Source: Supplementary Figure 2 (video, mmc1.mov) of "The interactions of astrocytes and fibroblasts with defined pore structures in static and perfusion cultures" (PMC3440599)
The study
The authors culture rat cortical astrocytes or human hTERT fibroblasts on thin polymer membranes with round pores (100–350 µm in diameter), suspended in medium in small Petri-dish chambers, and film how the cells interact with the pores, with or without medium flow.

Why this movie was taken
It shows an early stage of astrocyte culture, after 4 days, without flow (static culture module I, membrane held flat). The cells come from newborn rat cortex: 85–95% type 1 astrocytes, the rest mainly oligodendrocyte precursor cells and type 2 astrocytes, which have bi-, tri- or multipolar shapes. The membrane is transparent PDMS, about 100 µm thick, coated with collagen I. The round structure is a pore. Single panel, apparently phase contrast, no fluorescent marker; 20x, 6 min per frame. The diameter of this pore is not stated and there is no scale bar or printed clock.

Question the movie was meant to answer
How do the cells in the pore and the cells on the surrounding membrane move and affect one another over time?

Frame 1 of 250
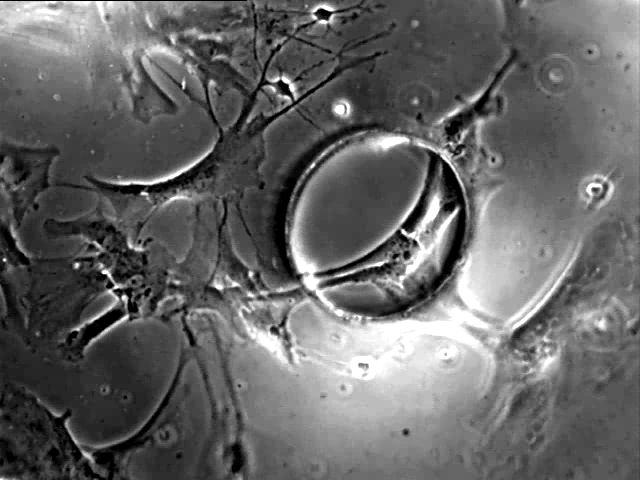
Newborn rat cortical astrocytes are settling on a collagen I-coated PDMS membrane, where integrins can grip the collagen and actomyosin can pull against those grips. A pore offers no floor, so a cell can enter only by anchoring to the rim or wall, or to another cell, and stretching between those points. The movie probes how such suspended cells move and how their pull is shared with neighbours on the membrane, without flow to push them.

At day 4 the culture is still sparse, with much bare membrane between cells. The pore is only partly bridged: a granular cell body, perhaps more than one cell, hangs along one side, and its smooth, inward-curved free edge spans from rim to rim, the shape expected of a contractile edge held at its ends. A strand runs from it over the rim toward the cell cluster on the membrane, so the two groups may already be mechanically linked. Near the other end of that free edge, a second granular cell sits on the membrane at the rim and sends a tapered, taut-looking extension away from the pore. Similar concave arcs edge other flat cells, probably type 1 astrocytes. The small, compact cells with thin branches beside the large branched cell are probably oligodendrocyte precursors or type 2 astrocytes, though shape alone cannot settle this.

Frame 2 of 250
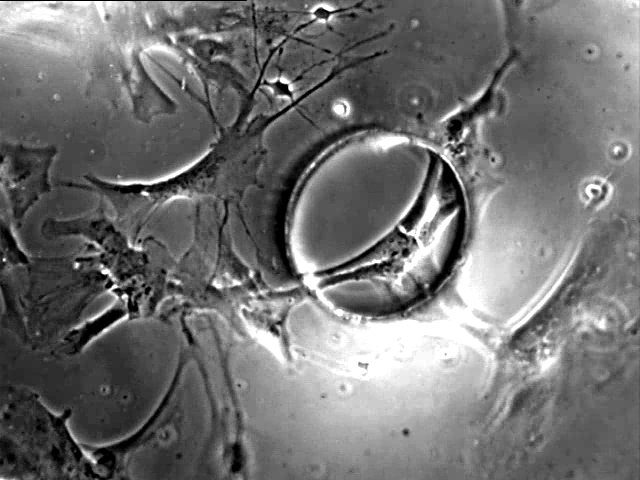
Over these six minutes the suspended cells keep their main bridge under steady tension while the thin material behind it remodels. The long free edge keeps its curve and both rim anchorages, and the strand over the rim to the membrane cluster is still in place. This suggests that contractile pull and adhesion are close to balanced, although a shape that holds does not measure force.

The change is on the side nearest the wall. The hazy sheet between the granular cell body and the wall now shows a rounded, paler patch bordered by darker strands, and the short attachment higher on the wall looks more continuous. Probably the cell is redistributing thin lamella and actin-rich strands among its wall contacts, which can happen within minutes. A small shift in focus or tilt could contribute, so one interval cannot show whether it is gaining or losing hold.

On the membrane, the branched cell and its small neighbours barely move; the brighter area below the pore is not evidence of spreading.

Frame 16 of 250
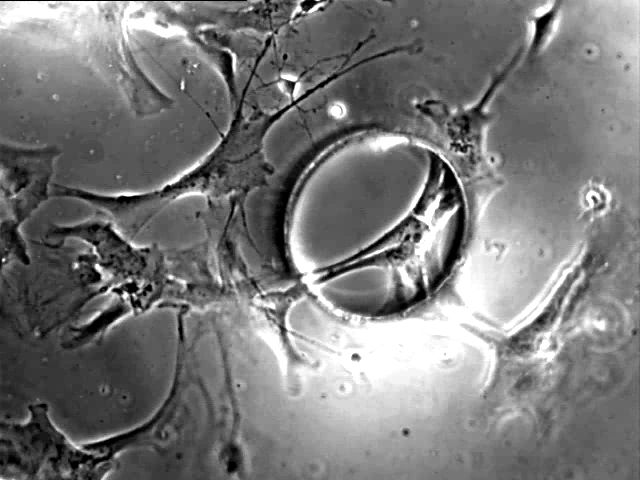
Over these 84 minutes the suspended cell is reorganising its anchors without letting go. The opening below the bridge, already there at the start, gains a crisp, rounded edge as the haze beside it clears and dark struts form against the wall. The paler patch noted earlier was no focus artefact: it persists behind the first strut, the bright folds around it shift within minutes, and it narrows toward a slit. The granular body has shifted wallward, leaving a narrower span to the far rim. Probably contraction is gathering thin sheet material into fewer load-bearing strands, while the main free edge hardly moves.

Cells on the membrane are more active. The large branched cell draws in lamella between its processes, deepening its concave margins, yet steadily lengthens the branch above the pore. Beside it, a flat cell narrows into a compact, bright-haloed body with a tapered tail, consistent with retraction during migration.

Near the rim cell, a spindle-shaped cell enters and moves down the line of the rim cell's long extension, perhaps using it as a guide. The rim cell meanwhile puts out a new short process away from it, so contact alone does not hold it still.

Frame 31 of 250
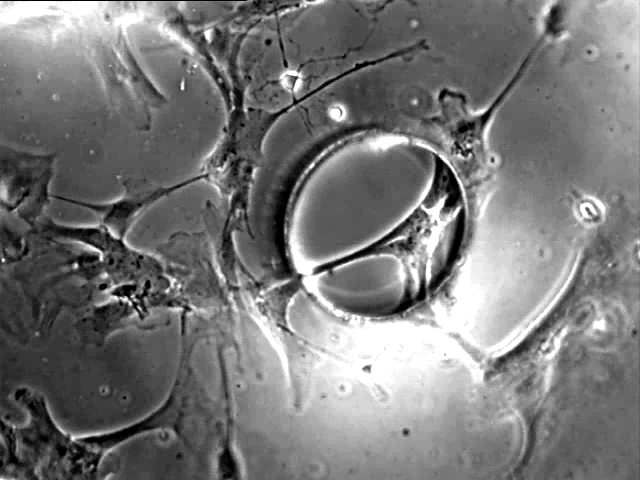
The suspended cell is consolidating its bridge into a few thicker strands, still anchored at both ends. Over these 90 minutes the gap near the wall widens into a smooth arch, the hazy sheet beside it resolves into separate struts, and the two converging strands near the far rim merge into one. This supports the earlier idea of contraction gathering thin lamella, probably by actomyosin bundling; the strand over the rim persists.

On the membrane, the branched cell narrows along a new axis: its broad side arm thins to a cord while the compact cell above elongates into a band reaching its body. Contact is clear, but mutual pulling is only inferred.

On the wall side, the flat cell's uneven double margin becomes one smooth arc and its corner slides, mostly early on, while staying connected toward the rim.

The spindle cell's advance stalls, with slight drift back along a thinner extension, weakening the guidance idea. The rim cell's new process ruffles and partly withdraws, so it was exploratory.

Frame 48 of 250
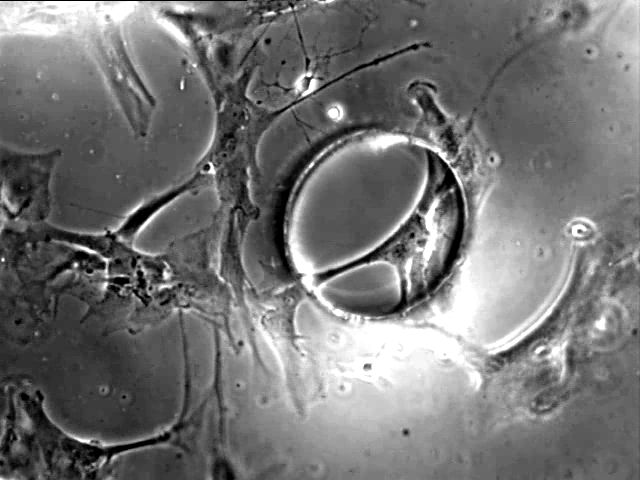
The suspended cell keeps its bridge while changing how it grips the wall. Over these 102 minutes its long free edge and end anchors hold, but the separate wall struts give way to a more continuous sheet around a bright seam, probably lamella respreading, so strand consolidation was not one-way. The strand over the rim fades about halfway through with no visible recoil of the bridge, suggesting that rim adhesion, not that link, carries most of the load.

The rim cell repolarises. The spindle cell withdraws early, and the once-straight extension then thins and bows as if its tension were lost. Meanwhile the rim cell's new process lengthens away from it with a ruffling tip, so calling that process merely exploratory was premature. Released tension may favour this front, though the timing is only suggestive.

On the membrane, the side-arm cell pulls in its ruffled margin and elongates toward the branched cell, its link on the other side thinning to a thread. The branch above the pore stops lengthening. The wall-side flat cell keeps its arc but retracts its trailing lamella.

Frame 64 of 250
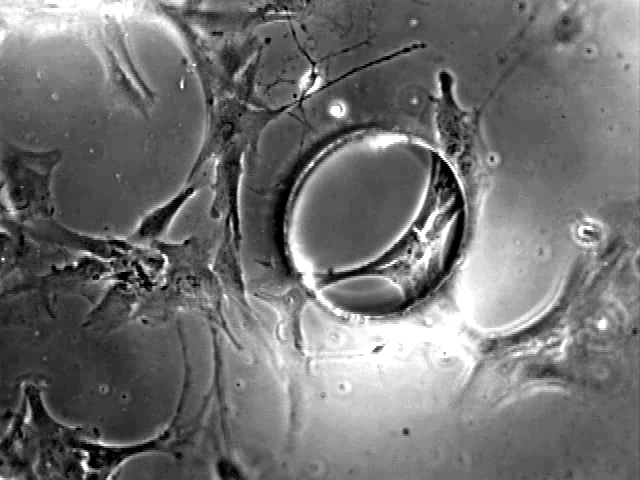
The suspended cell is shifting its load toward the near wall while keeping both end anchors. Over these 96 minutes its long free edge, nearly stationary until now, bows gradually wallward, enlarging the main opening, and the body and bridge strand flatten the arched gap beside them. The respread sheet did not last: a lens-shaped gap opens against the wall early and persists, framed by strands. Probably wall-side contraction now outweighs pull from the far rim. The lost strand over the rim could have contributed after all, although its anchor holds.

The rim cell's front is not persistent. Its process first collapses into short spikes, then the cell regrows a single blunt process in a new direction, typical of repeated edge protrusion and retraction.

The wall-side flat cell's arc slides closer to the rim as a second concave margin forms behind it, narrowing the cell into a band. On the membrane, the band reaching the branched cell shortens late, leaving at most a faint thread, so that contact is weakening.

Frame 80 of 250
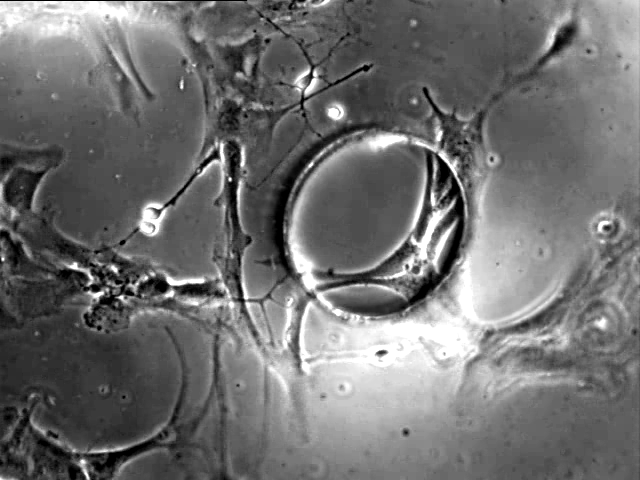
The cluster on the membrane is pulling in its lamella, while one small elongated cell is probably dividing. That cell, between the cluster and the branched cell, first stretches into a taut cord, swells into a bright spindle, and within the last 18 minutes becomes two rounded, bright lobes still tethered by thin processes. Cytokinesis fits best, since radial glia elsewhere can keep a long process throughout mitosis (PMC5290330), but apoptotic blebbing is not excluded. Its tether persists, so calling that contact weakening was premature.

The cluster's sheet gathers into a thick band, leaving fine branched fibres to the pore rim. The vertical arm it meets shows a blunt, haloed upper end, so the "branched cell" was probably at least two cells. The branch above the pore retracts, mostly late.

The suspended cell continues condensing into thicker strands with clearer slits at the wall, and its bridge further flattens the arched gap. The rim cell swaps its blunt process for thin spikes. The long extension beside it thickens from the returning spindle cell's end and tapers toward the rim cell, so this growth probably belongs to the spindle cell's own process.

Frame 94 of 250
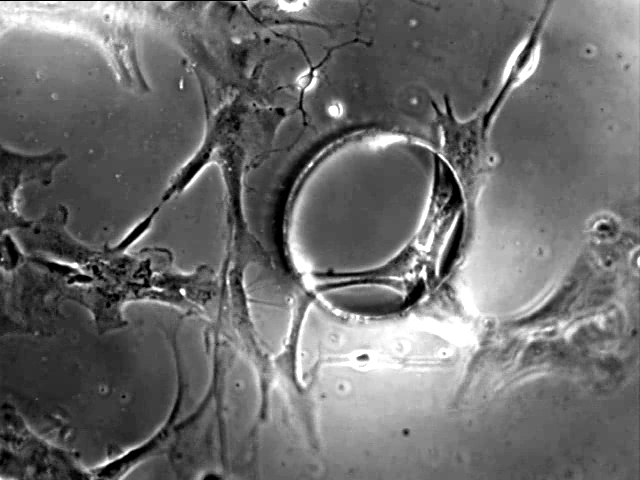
The tethered cell has now separated into two parts, which strongly favours division over apoptosis. Its two rounded lobes stay distinct for nearly 20 minutes, respread along the old tether as one cord by about 24-30 minutes, then draw apart. By the end, two tapered cells, probably the daughters, are joined by only a thin, beaded thread, perhaps an intercellular bridge still being stretched. They seem to inherit the parent's contacts, one with the cluster and one with the upper sheet.

The cluster switches from gathering to protrusion as ruffled lamellae spread from its margins, while its link to the vertical cell loosens. That cell's blunt end blends into the sheet above, and the branch above the pore collapses after about 40 minutes.

Near the rim cell, the spindle cell shifts suddenly toward it in the last 12 minutes and becomes bright-haloed, with its processes straightened. Contraction or early mitotic rounding could explain this.

The suspended cell keeps its end anchors but pulls further wallward. Its bridge separates into parallel strands as the wall slits narrow, so consolidation is again partly reversible.

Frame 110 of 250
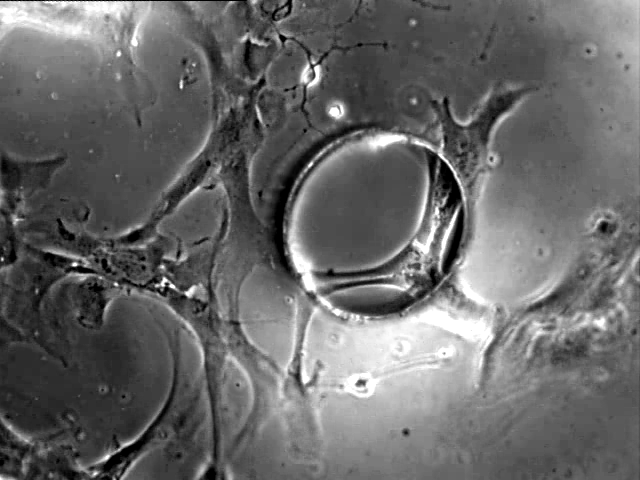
The spindle cell beside the rim cell now appears to divide, settling the earlier choice between contraction and mitotic rounding. It rounds up on its tether, becomes two bright lobes within about 30 minutes, and by 48 minutes the lobes have flattened into a kinked cord. The far daughter then leaves along the original line. The near one collapses toward the rim cell and respreads as a tapered process whose boundary with it can no longer be traced. Probably the parent's retained processes steer the daughters in opposite directions, much as in the first division.

The first pair did not simply separate: their thin link thickens into a broad band between the upper sheet and the cluster, probably as the daughters respread along it. The vertical cell beside them also flattens, spreading lamella toward the pore, and the cluster reconnects with the sheet below.

The suspended cell's strands remodel, but its main edge and anchors hold, so these nearby changes do not visibly unload it.

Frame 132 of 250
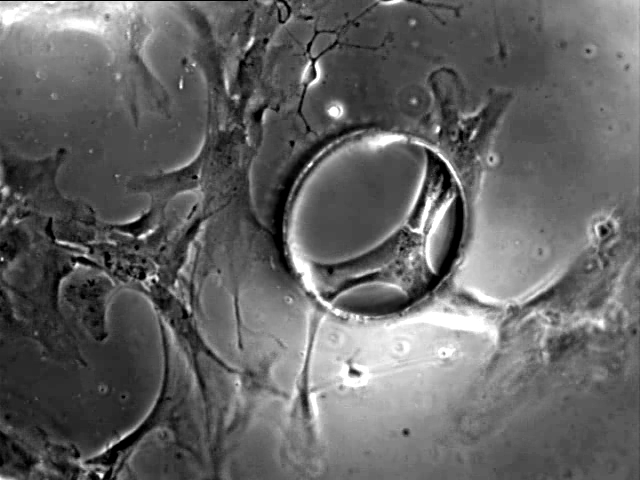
The suspended cell reverses its long pull toward the wall and rebuilds itself as a three-armed sheet. Once its two parallel bridge strands fill in to form continuous material, its granular body spreads away from the wall, and the main free edge flattens and advances into the opening. Late in these 132 minutes a smooth arch opens at the wall, leaving three concave margins between separate anchorages. Probably lamella refills between actin-rich strands while some wall contacts release, so the pull is shared among fewer points. The far-rim anchor still holds.

Just outside the rim at that wall, the flat cell parts briefly. A slit-shaped window opens in it at about 80 minutes, a bright-haloed mass bunches up there at about 114 minutes, and thin lamella has refilled it by the end. The wall arch opens over the same minutes, so the two cells may be pulling on one stretch of rim, but the link is only a guess.

Elsewhere on the membrane, the broad band from the first division proves temporary: it lets go of the cluster midway, becomes a blunt process, and swings back toward the upper sheet. Below the pore, the process reaching the rim thins into a straighter cord, suggesting tension. The rim cell's neighbouring tapered process, left by the second division, shortens early, then the rim cell's other process swells into a rounded, ruffling lobe.

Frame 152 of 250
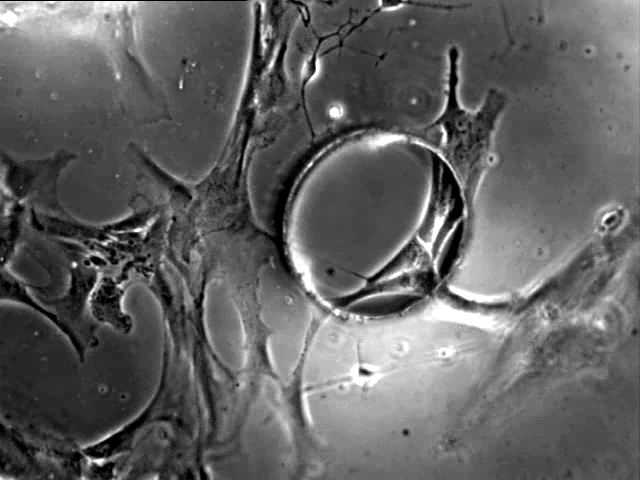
The suspended cell abandons the three-armed sheet and again contracts into strands. The wall arch narrows to a slit within about 40 minutes as the granular body returns toward the wall. Meanwhile a gap opens in the lamella near the far rim, leaving the old free edge as a fine filament. By the end, that filament has lost its visible connection to the rim, the gap has joined the main opening, now roughly 40% larger in area, and the exposed margin has pulled nearly straight. The far-rim hold now runs through the lower strand. Probably tension thinned a poorly reinforced part of the sheet until it parted, while the bundled strand carried the load.

On the membrane, the upper sheet contracts into a taut column with a long concave margin, and the cluster withdraws lamella into a granular knob. Windows widen around the vertical cell's strands. Below the pore, the process reaching the rim thins further, and the compact bright cell beside it raises a fine process of its own to the rim.

The rim cell's ruffling lobe does not collapse. Its tip keeps advancing while its sides draw in, until a broad, thin lobe has become a dense, narrow rod with a blunt tip, as expected if spread lamella consolidates into a process.

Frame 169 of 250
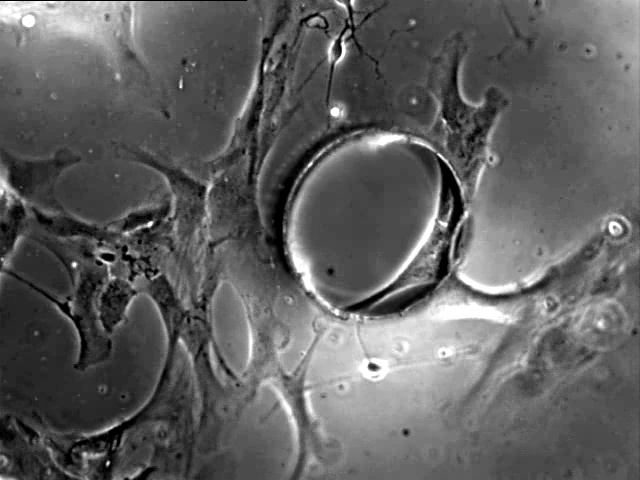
The suspended cell completes its recovery from the lost far-rim filament, resorbing the remaining stub within about 30-40 minutes. It then smooths the opening's kinked margin into one arc still held at both ends, as expected if tension now spreads along a continuous cortical edge. The margin does most of its further retreat in the first hour and then stops, so the pull and the anchors seem to reach a new balance. Over these 102 minutes its bright strands merge into a granular sheet around a short seam, while its upper arm narrows and exposes a darker gap along the wall. The cell is therefore refilling between strands as it pulls wallward.

On the membrane, the taut column relaxes into a flatter sheet, and the vertical cell's lamella meets the cluster's processes, enclosing an oval bare patch. The cluster's granular knob also respreads. Below the pore, the process thins into a fork, its outer margin turning concave.

The rim cell's narrow process broadens into a lamella after about an hour. Above the pore, a small branched cell, probably an oligodendrocyte precursor, shifts mostly late, swinging and straightening the fine process it extends toward the rim.

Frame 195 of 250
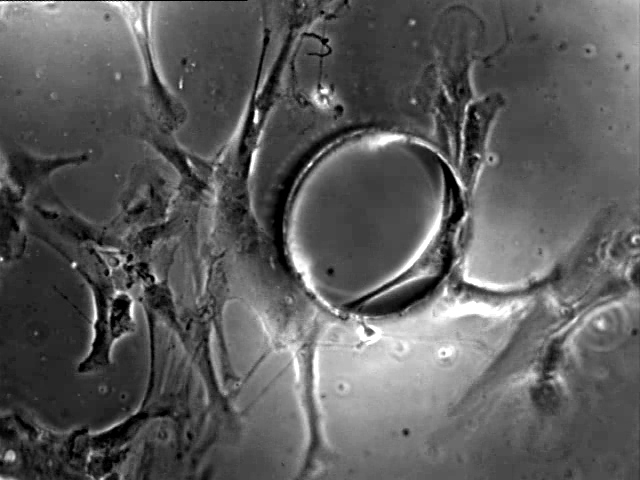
Two small cells now pull their bodies toward the pore along fine processes they had already laid toward the rim. Above the pore, the branched cell, the probable oligodendrocyte precursor, rounds into a bright-haloed body by about 54 minutes, then travels steadily down its leading process, trailing thin, curled, beaded branches. This fits somal translocation by actomyosin pull on an anchored front, though beading and a rough final outline leave early degeneration possible. Below the pore, the compact bright cell shortens its process and covers about two-thirds of the distance to the rim. By the end a fine dark process lies just inside the rim in line with it, so its front has probably already crossed.

The suspended cell keeps its main edge and far-rim strand while the granular sheet shrinks and both wall gaps widen, so refilling has given way to consolidation again.

On the membrane, the upper sheet re-tightens along its pore-facing margin, the cluster ruffles into the oval bare patch, and a new cell's rounded, ruffling tip arrives at the sheet's side arm. The fork below the pore becomes one straight column. The wall-side flat cell gathers into a denser band with a new concave margin behind it. The rim cell's process flattens late into a thin fan, while a bright cleft opens between it and the granular neighbour beside it. That neighbour, probably the near daughter of the second division, therefore seems to have remained a separate cell.

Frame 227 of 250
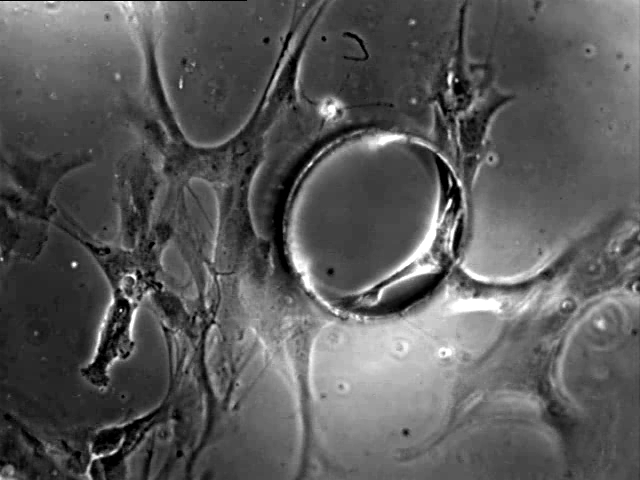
A small cell crosses from the membrane into the pore, then settles against the suspended bridge. The compact cell at the lower rim leads with a fine process reaching inside the rim toward the far-rim strand. Between about 48 and 84 minutes its bright body shrinks outside the rim as a dark body grows directly opposite, just inside. The two changes match in place and time, so this is one cell slipping over the edge. It first sits between wall and strand, then spreads along the strand and draws out a bright-edged process. The strand shows no visible detachment, while the upper arm splits late into bright cords along the wall.

The probable oligodendrocyte precursor stops just short of the rim and regrows fine processes, including a long one along the rim. Its link to the curled trailing branch thins to a thread, yet from about two hours the branch moves back toward the cell, as if reeled in. This makes the earlier possibility of degeneration less likely.

On the membrane, the upper sheet and its side arm join into one smooth arch, probably sharing tension between two anchored arms. Below it, thin lamella opens into windows crossed by straight strands. The rim cell's fan collapses early into a long, narrow process, then broad ruffling lamellae spread from its flanks while its neighbour draws out a pointed arm. The wall-side flat cell respreads part of its trailing lamella while another concave margin opens behind it.

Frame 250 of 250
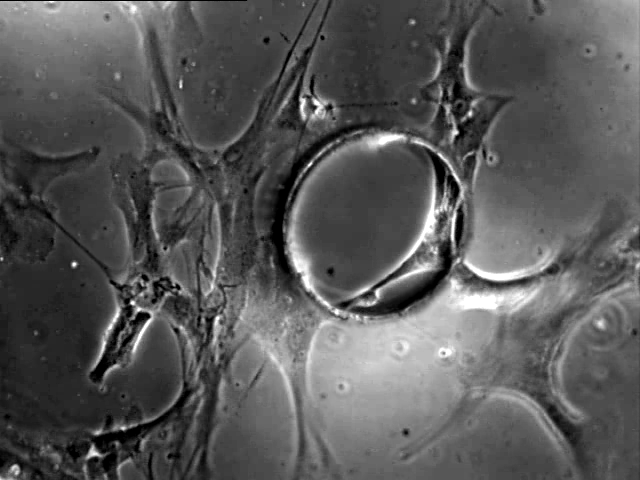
The suspended cell ends the movie still on its bridge, after one more cycle of wall release and refilling. For about 70–90 minutes the dark gap along the wall widens as the upper arm narrows. Granular material then respreads around the bright cords, leaving a smaller, lens-shaped gap. The main edge and far-rim strand barely move, so the cell probably remodels wall lamella while reinforced strands carry the load. The cell that crossed the rim stays against the strand as a small, bright-edged wedge. Its outline remains distinct, so it seems to rest on the bridge rather than merge with it, though its type is unknown.

The probable oligodendrocyte precursor dims and shifts against the upper sheet's side, keeping its long process along the rim. Its curled trailing branch straightens, comes closer still, and vanishes in a single interval at about 60 minutes. A short dark process appears on the cell body at the same moment, so the branch may have been drawn in, although detachment is not excluded.

On the membrane, the upper sheet's smooth arch sharpens late as its side arm frays into straight strands, so its shared-tension shape was temporary. The rim cell's narrow process broadens into a concave-sided column, again reversing a retraction.

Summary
Astrocytes adhere to collagen and pull with what is probably actomyosin. The suspended cell has no floor, so it must balance that pull between anchorages on the rim and wall. Over about 25 h it never fully bridges the pore and never lets go. It cycles between bundled strands and thin sheet: gathering by 3 h, partial respreading by 4.7 h, pulling wallward from about 5 to 9 h, then forming a three-armed sheet by 13.1 h. Between 13 and 15 h the sheet parts and the old free-edge filament loses the far rim. The hold passes to a lower strand, which lasts to the end, leaving an opening roughly two-thirds larger in area than at the start. On the membrane, cells protrude, retract and exchange contacts more freely. Two small tethered cells appear to divide, at about 7.5–9 h and 9.5–11 h. From about 17 h, two small glia pull their bodies toward the rim. One crosses it at about 20–21 h and settles against the suspended strand; the other stops just short.

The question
The movie answers this partly. Movement is clear: the suspended cell remodels between lasting anchorages (frames 1, 48, 94), changes its far-rim hold (frames 132–152), then keeps the new one (frames 169–250). Membrane cells repeatedly reverse direction, as the rim cell shows, and their contacts coincide with changes of shape. Mutual influence is less certain. Loss of the strand over the rim (frames 31–48) causes no immediate recoil, although wallward bowing follows by frame 64; nearby divisions do not visibly unload the bridge (frames 94–110). A brief window in the flat cell outside the rim coincides with release of the wall arch (frames 124–131), but only once. The best case of direct interaction is the small cell that enters the pore and spreads on the strand (frames 203–227), though its type is unknown and the bridge does not visibly respond. Forces are not measured, and one pore cannot separate cause from coincidence.

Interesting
First, the tethered cells keep processes through apparent division, and their daughters respread along them (frames 64–110). Retained processes may steer daughters; division is fairly certain, steering is not. Label DNA, tubulin and membrane, then cut one process by laser before cytokinesis and track the daughters.

Second, when the sheet parts near the far rim, the bundled strand holds and the margin straightens (frames 132–169). Reinforced strands may protect suspended cells from complete detachment. I am moderately confident about the change of hold, less about load. Image actin, myosin and paxillin, ablate strand or sheet, and compare recoil with and without blebbistatin.

Third, small, probably oligodendrocyte-lineage cells move toward the rim along fine processes, and one slips over it in about 40 minutes, then uses the astrocyte strand as support (frames 169–227). Astrocyte bridges could serve as paths across gaps. The crossing is clear; the identity, and whether the bridge attracted the cell, are not. Use NG2 or PDGFRα labelling with confocal imaging, comparing bridged and empty pores.

